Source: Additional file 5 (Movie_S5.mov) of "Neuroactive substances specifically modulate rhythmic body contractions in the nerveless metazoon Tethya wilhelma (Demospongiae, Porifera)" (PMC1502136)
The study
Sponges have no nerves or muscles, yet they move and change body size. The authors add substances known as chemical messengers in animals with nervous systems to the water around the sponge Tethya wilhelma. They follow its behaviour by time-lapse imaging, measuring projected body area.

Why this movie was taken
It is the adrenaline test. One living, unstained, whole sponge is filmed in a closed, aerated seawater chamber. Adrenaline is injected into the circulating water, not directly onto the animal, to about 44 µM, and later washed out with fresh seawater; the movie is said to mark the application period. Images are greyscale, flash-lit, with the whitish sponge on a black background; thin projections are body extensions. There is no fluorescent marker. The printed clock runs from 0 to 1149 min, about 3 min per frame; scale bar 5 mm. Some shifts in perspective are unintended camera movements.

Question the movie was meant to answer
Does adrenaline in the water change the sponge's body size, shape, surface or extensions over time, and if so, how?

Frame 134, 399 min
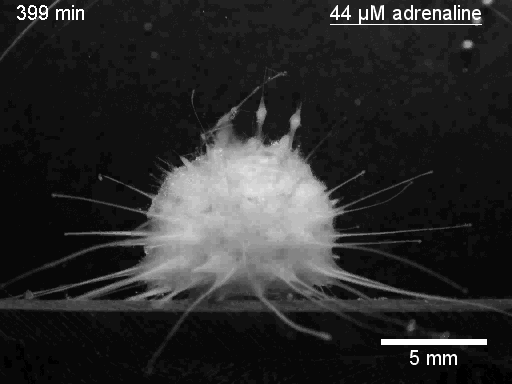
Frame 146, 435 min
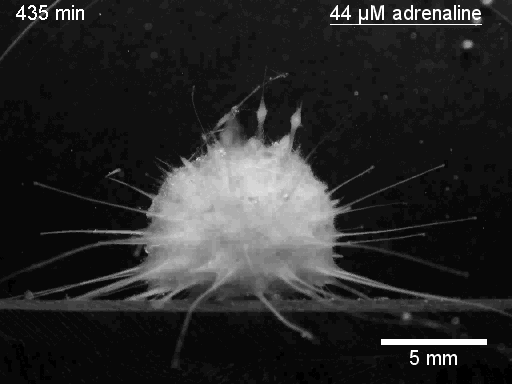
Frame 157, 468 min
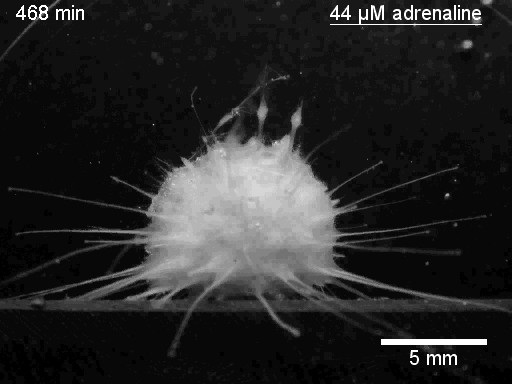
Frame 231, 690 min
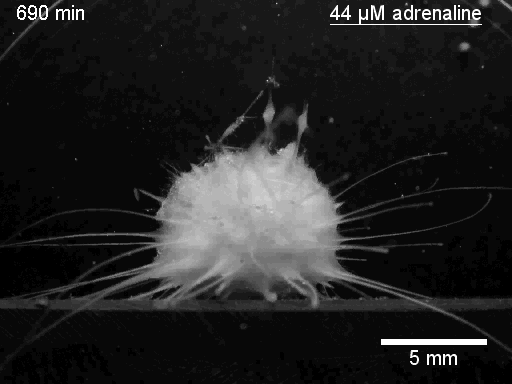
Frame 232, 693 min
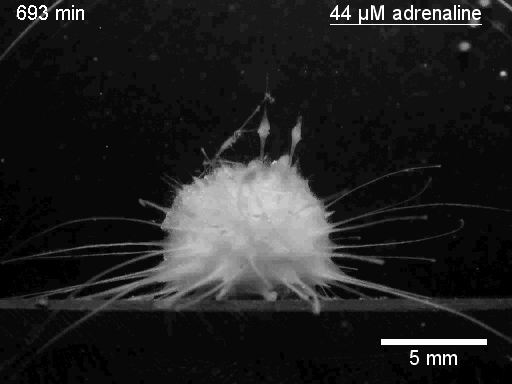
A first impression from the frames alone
Contraction trigger is strongly delayed in adrenaline, then partly escapes while adrenaline is still marked. Seen: onsets every 90-96 min before exposure, then intervals of about 240, 160 and 110 min, then about 105, 97 and 98 min after exchange. Contraction and refilling keep their usual speed, so the contractile cells work. Inference: adrenaline acts on the unknown trigger, and the progressive shortening before washout points to desensitisation, uptake or chemical breakdown rather than simple block. Baseline cycles were already lengthening slightly, injection disturbance is not controlled, and this is one animal.

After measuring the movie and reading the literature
Adrenaline delays sponge contractions; escape unproven
In this one sponge, the first wait for a contraction after adrenaline was about four hours instead of one and a half and the next was shorter, but the contraction that seemed to complete the recovery began as the water was being changed, so a steady escape from the drug is not shown.

No sham injection scored for cycle length, second animal, re-dosing or water assay is available, so cause and mechanism stay untested.

Tethya wilhelma contracts rhythmically without nerves or muscle. This animal contracted every 90-95 min, then received 44 uM adrenaline about 40 min before the next contraction was due. It stayed expanded for a 240 min interval; the following one was 160 min. Both contractions (2 of 2) were quick and nearly reached the usual contracted size, with lower amplitude because the expanded body had sunk. What changes most is when contraction starts. That part of the reader's finding holds for this animal.

The progressive escape does not hold as stated. The third interval, 111 min, ends at the water exchange: particles flood frame 267 and the body has shrunk in frame 268. Of four movies with an exchange, three contract around it (adrenaline, cAMP, NO donor), the NO case starting about one frame early; caffeine does not. The paper says most sponges responded to washout and cites this plot. Without that contraction the trend is one step, 240 to 160 min. Under the NO donor, intervals run 264, 162, 318, 240 min, so a single step proves little. At 22 uM the published trace shows no shortening.

Injection disturbance is an unlikely cause: after nicotine, intervals were 105-126 min against 93-102 before, and seawater injections did not cause contraction, though period was not reported for that control.

Body brightness falls after adrenaline in expanded frames (183 to about 173) and contracted frames (about 188 to 171), levels off by 450 min, and rises at the exchange. None of five other movies shows this, but only three of them include an exchange. Coloured oxidation products are a possible cause. Against this, brightness after the wash (192) overshoots the baseline, the images are grey, nothing was assayed, and the second interval stayed long after the dimming levelled off. It cannot separate drug loss from desensitisation or chance.

The source paper reports the slowing, its irregularity and the rhythm interpretation, and plots this recording in Fig 5a. Its 154.8 min mean of four cycles closely matches my 237, 162, 108 and 114 min, suggesting that the last two, ended at or after the wash, were counted as exposed; if so, the table understates the slowing.

Verdict: the delay is real in this animal and already published. Progressive escape is not established. The dimming is a minor lead.

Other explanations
1. Washout-triggered third contraction (about 80%). For: onset within one frame of the particle burst; cAMP area falls in the same frame as its particle rise (185), though a camera shift may add to that step; the paper says most sponges responded to washout, citing Fig 5a. Against: caffeine does not contract at its exchange; NO order is ambiguous; 111 min is also a plausible endogenous time.
2. Irregular rhythm without trend (about 50%). For: a single step; NO-donor intervals run 264, 162, 318, 240 min; the paper says irregular. Against: baseline here was very regular.
3. Adrenaline loss by oxidation as main cause of the 240-to-160 step (about 25%). For: dimming seen only in this movie, mostly complete by about 450 min, before the 528 min contraction; camera and flash manual. Against: greyscale, no chemistry, the post-wash level overshoots the baseline, and the second interval is still long well after the dimming has levelled off.
4. Desensitisation or uptake (about 20%). For: the paper mentions desensitisation for GABA. Against: nothing here tests it.
5. Spontaneous lengthening (about 5%): baseline drift is only 90, 94, 95 min.
6. Segmentation or dimming artefact (under 2% for the intervals): two thresholds and Fig 5a agree.
Rivals 2-4 overlap and need not sum to one.

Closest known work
PMC1502136 (opened; the source, and the nearest known paper): same recording, same slowing, same inference that adrenaline acts on the rhythm. What is left as new is small: the third interval ends at the wash, the probable make-up of the table's N=4, and the dimming.
PMC11883242 (opened in passages): ATP and glutamate coordinate Ephydatia contractions; cites the source; no adrenaline result returned.
PMC12665527 (opened in passages): dopamine signalling in Sycon and Halisarca; no contraction-rhythm test returned.
PMC12457966 (opened in passages): oxidised epinephrine forms a red chrome but no melanin; non-enzymatic oxidation is much slower, which counts partly against fast dimming here.
PMC10451219 (opened in passages): epinephrine autoxidation in alkaline medium; not seawater, no sponge.
Ellwanger 2007 (GABA and glutamate in Tethya) was not found by search and not opened.

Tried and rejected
First particle-burst script returned nothing; replaced by background level plus viewing. Aborted contractions persisting at the old period: area sags slowly at 390-520 and 620-650 min, but frames show no clear local contraction; not claimed. Background and substrate dimming as a dye measure: rejected, because background depends on suspended particles and the NO movie's substrate strip also dims and recovers. Body brightness in the NO movie drifts down (about 203 to 194) without recovering at exchange. Grey levels are quantised by compression, so no concentration was calculated.

